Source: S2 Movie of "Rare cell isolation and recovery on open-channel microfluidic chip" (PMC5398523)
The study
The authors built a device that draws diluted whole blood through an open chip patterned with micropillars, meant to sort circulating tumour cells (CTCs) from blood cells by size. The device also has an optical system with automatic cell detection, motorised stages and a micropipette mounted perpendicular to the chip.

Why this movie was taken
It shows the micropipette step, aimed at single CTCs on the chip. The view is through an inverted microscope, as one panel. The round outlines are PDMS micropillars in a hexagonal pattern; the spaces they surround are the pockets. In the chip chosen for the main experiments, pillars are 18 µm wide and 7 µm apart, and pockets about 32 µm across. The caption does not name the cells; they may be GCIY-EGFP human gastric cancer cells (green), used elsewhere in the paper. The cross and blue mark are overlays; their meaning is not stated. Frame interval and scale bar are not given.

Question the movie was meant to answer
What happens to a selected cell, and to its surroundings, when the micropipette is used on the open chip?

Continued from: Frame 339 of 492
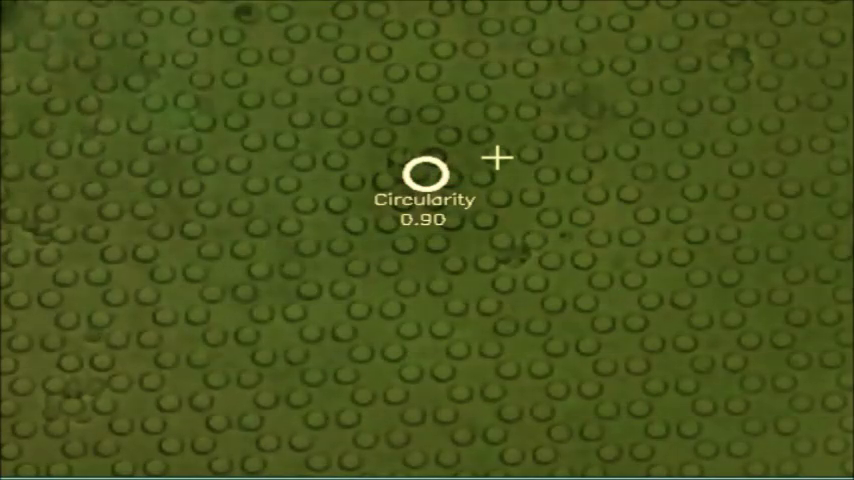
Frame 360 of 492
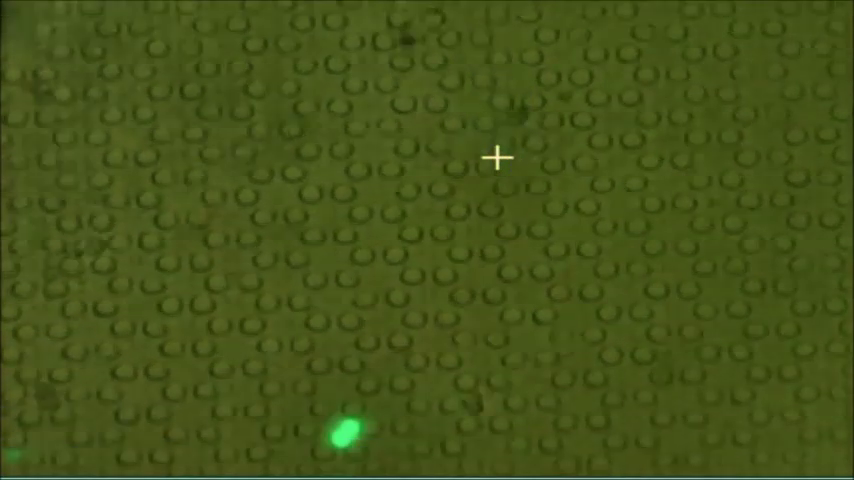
The fourth pick did leave a lasting mark: once the software ring goes, dark material and a few blurred, poorly outlined pillars show at the emptied pocket. The mark then travels with the pillars, so it is stuck residue or bent PDMS, as after earlier picks, and tip contact remains likely.

After a pause the stage carries the chip roughly 140 µm, bringing in a fifth strongly EGFP-positive body, seated within a pocket. It is elongated and faintly two-lobed, about 35 by 25 µm with glare. Two touching cells, a dividing cell or one squeezed against a pillar would all fit, although its length, about that of the whole 32 µm pocket, favours two cells; smear is less likely, because its long axis is oblique to the travel. Another weak EGFP signal appears far off at the edge.

The faint patch near the lost dimmer cell's pocket shifts with the array, so it is material stuck to the chip, and then leaves the field. The dimmer cell itself does not reappear.

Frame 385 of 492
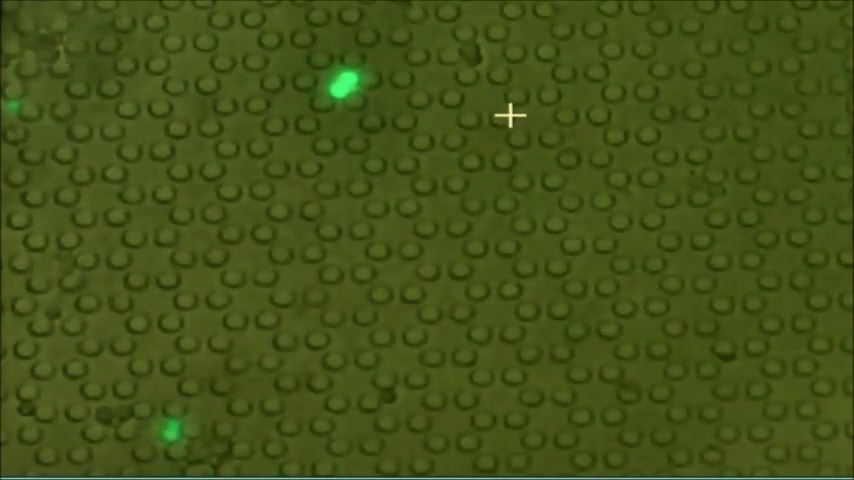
The sieve is carried on roughly 350 µm by the pillar ruler, slows and stops, and the fifth strongly EGFP-positive body stays in its pocket without turning or changing shape. Confinement by the pillars fits, since an elongated body free in the liquid might have rotated, although a thin liquid layer moves with the chip and would shear it little. Its oblique, two-lobed outline is the same moving and at rest, which all but rules out smear. A doublet, a late dividing cell or one cell bent against a pillar remain possible, because no nuclear or membrane marker separates them.

A smaller, dimmer EGFP-positive body enters about 375 µm away and also keeps register with the array. Low expression, leakage or a different focal height could explain its weakness. Dark material lies near it, and some pillars elsewhere look poorly outlined; since no pipette has been seen acting at these sites, retained debris or pre-existing defects are plausible. No fresh suction is visible once the chip stops.

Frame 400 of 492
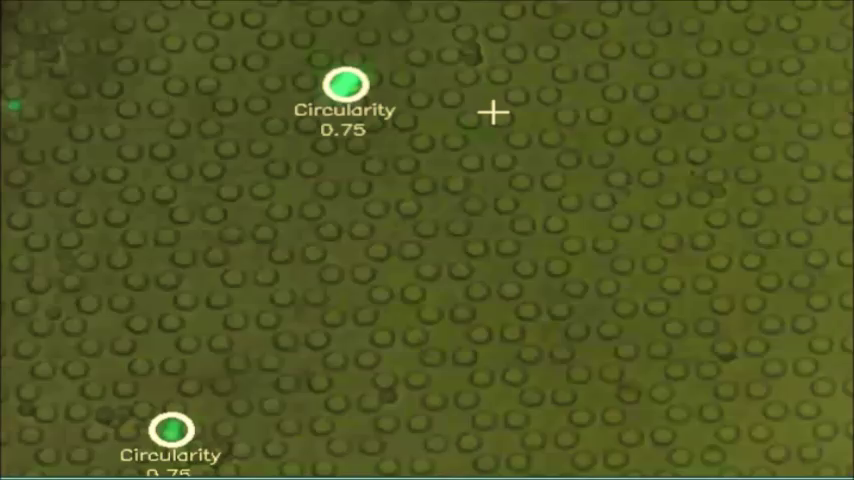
The sieve still holds both EGFP-positive bodies in their pockets, and the software now accepts both as targets. Each appears to score 0.75, though for different shapes. The bright fifth body is detected as one broad oval, about 34 by 25 µm by the pillar ruler, with a ragged spur probably due to glare. Glare has filled in its faint waist, so the score cannot separate a doublet from a dividing or bent cell.

The dimmer body is detected at only about 12 by 22 µm, with a small lobe on a larger one. A small cell with a bleb, a cell with an attached fragment or a partly detected dim cell would fit. It still exceeds the 7 µm gaps, so size-based retention is plausible, but its EGFP is evidently stronger than that of the dim cell rejected earlier.

A third weak EGFP signal at the field edge barely passes the threshold and gets no ring. The cross is only starting toward the bright body, and no pipette flow is visible.

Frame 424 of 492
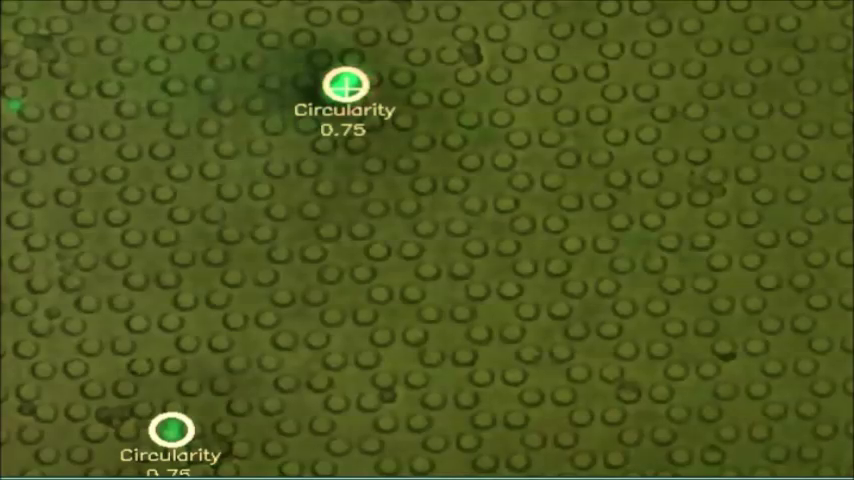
The fifth, bright EGFP-positive body is still held in its pocket as the micropipette arrives, as were all four earlier targets, so approach by itself does not free a cell. The cross settles on the body and, after a pause, briefly changes appearance. A soft shadow at the far corner then fades as a dark tip and its shadow appear beside the target, again suggesting the pipette was parked there. The nearest pillars blur and darken but keep their spacing, with no hexagonal disturbance, so strong suction or firm contact has probably not begun.

A diffuse greenish haze appears abruptly with the tip, reaching roughly 150 µm on one side, with fainter patches further off. It stays put rather than spreading, and the target's EGFP shows no matching loss, so light scattered by the pipette or video processing is likelier than leakage. The dimmer target, roughly 375 µm away, and the weak signal at the field edge keep their EGFP and positions.

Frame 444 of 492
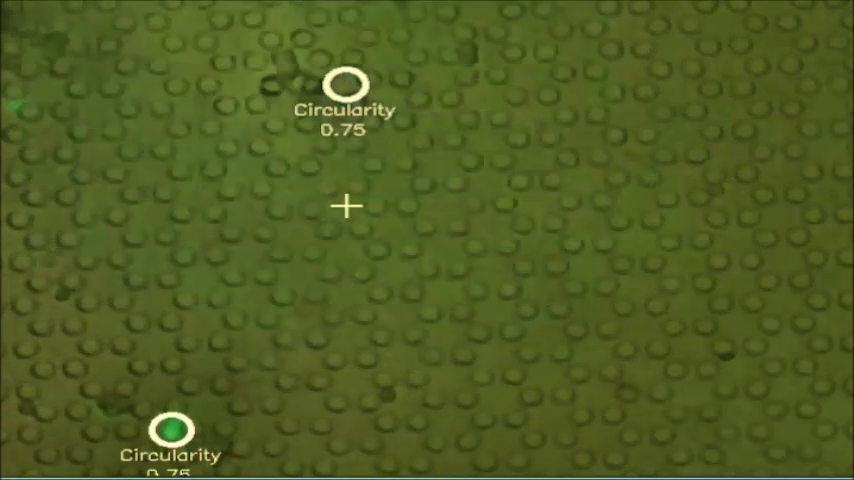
The fifth target leaves its pocket as abruptly as the other four, so its bulk and elongated, two-lobed form gave no obvious extra hold. Its EGFP is lost as the pillar pattern distorts, and none remains in or near the ring once the disturbance clears. No lobe is left behind: if this was a doublet, both cells probably went together, so one pick need not mean one cell. Aspiration remains likeliest; the greenish crescent beside the dark centre stays put rather than streaming, giving little support to lysis.

The disturbance holds almost unchanged, with weaker effects to roughly 200 µm, then vanishes abruptly. Its dark centre sits about 35 µm to one side of the target, and new dark-edged pillars remain on that same side, strengthening the case for tip contact. Pillars look softer over a wide area, so liquid or focus may not have fully recovered.

The dimmer target, roughly 375 µm away, and the weak edge signal keep their EGFP. Both are drawn about 4 to 6 µm toward the tip while the pattern holds, as the pillars are, and largely return when it ends. Here, then, the cells simply ride the elastic array.

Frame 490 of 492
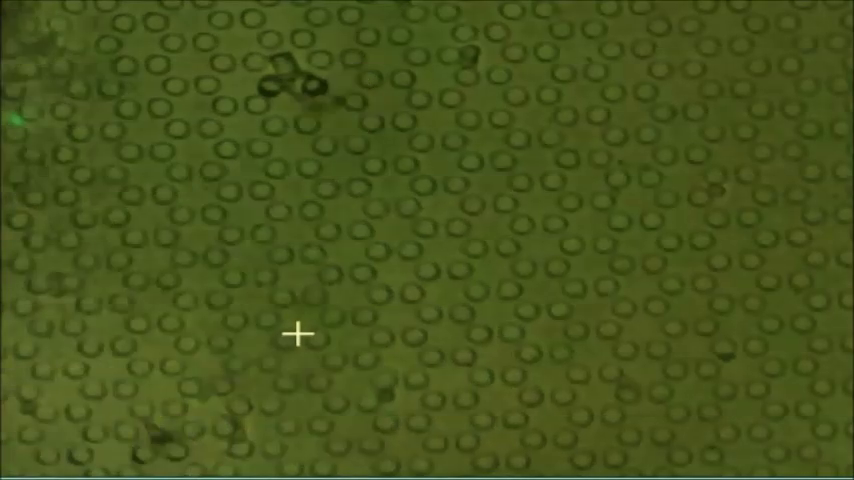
The sixth target, the smaller, dimmer EGFP-positive body, leaves the sieve like the other five, so weaker EGFP brought no obvious extra hold. Its signal persists as the tip and shadow arrive and is lost just before the pillars distort, which suggests that suction at the tip, more than the deformation, removes the cell. It stays absent once the ring and disturbance clear. Aspiration is likeliest, but neither intact capture nor viability is shown.

The disturbance, with weaker effects to roughly 200 µm, holds steady and then vanishes, and pillars beyond it are again drawn a few micrometres inward, fitting pressed or pulled PDMS. Dark marks remain around the emptied pocket, and the patch previously beside it has gone or been displaced. With its ring gone, the fifth pocket shows bunched, strongly dark-edged pillars, supporting tip contact. Pillars elsewhere look sharp, so the wide softening was temporary.

The weak edge signal, roughly 350 µm away, survives but hops about 15 µm toward the tip as suction begins, from one gap between pillars to the next, while nearby pillars shift only 1 to 2 µm. It stays there after the pillars recover. Picking thus spares this distant cell from removal but moves it, so it was only loosely held.

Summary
The chip works as an open sieve: pillar gaps of about 7 µm should pass deformable blood cells and hold larger, stiffer tumour cells in pockets, where a pipette can reach them from above. No blood passes in this movie, so it does not show sorting itself. The frame interval is unknown, so times are frame numbers.

The stage brings in three EGFP-positive cells, probably GCIY, by frame 53. They keep register with the pillars, which fits confinement but not necessarily a firm hold. Software scores their shape (67), and they leave their pockets one at a time (about 102, 147 and 191). The chip moves to a fourth target (263), removed at 307, then to a fifth, two-lobed body (360), removed at 426. A sixth, dimmer target goes at 469.

Each target survives the pipette's approach but loses its EGFP as, or just before, the surrounding pillars distort in a roughly hexagonal zone. The array then mostly recovers, leaving local dark marks.

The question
The movie answers partly. Removal is clear: six of six selected EGFP-positive bodies disappear from their pockets, and the emptied sites are seen at frames 120, 165, 231, 339, 444 and 490. Aspiration is likeliest, but no cell is seen inside the pipette or released from it, so intact capture and viability are unproven.

The surroundings respond more widely than the target. A strong disturbance reaches about 100 µm and weaker effects about 200 µm. Across the field the pillars are drawn toward the tip, about 6 µm at 200–250 µm, and spring back, which points to elastic PDMS under the tip. Dark marks or bunched pillars persist at several emptied pockets (231, 360, 490).

Other cells are not fully spared. After the first pick, neighbours 265–340 µm away shift roughly 6–13 µm within their pockets (120–147). In the fourth pick an unselected dim cell about 180 µm from the target slides toward the tip and is gone afterwards (339). Bright neighbours are never removed by another cell's pick.

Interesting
1. The targets differ in brightness and shape (scores 0.64 to 0.93), yet all leave abruptly, and bystanders slip within their pockets or from one pillar gap to the next (490). I am fairly sure most are loosely confined or settled rather than firmly adherent. Varying suction and the time since capture, with an adhesion-blocking control, would test this.

2. EGFP differs widely between trapped bodies, and a dim one is rejected (279) while another dim one is accepted (400). Low expression, leaky membranes or focal height could explain it. In the paper's isolation movie, a paired body looks dim and blurred until it settles and brightens, so height can matter, and doublets do arrive on the chip. A viability dye, a nuclear stain and focal stacks would separate these, and would show whether the two-lobed body (360) was a doublet.

3. One pick need not mean one cell: the dim bystander vanished without being chosen. The loss is clear, but whether it was aspirated, washed away or lysed is not. Imaging the pipette's contents, with tracer beads and fast imaging of the flow, would tell. Re-detecting cells before each pick, as done for thin suspensions elsewhere (PMC4746594), would also guard against the drift seen here.

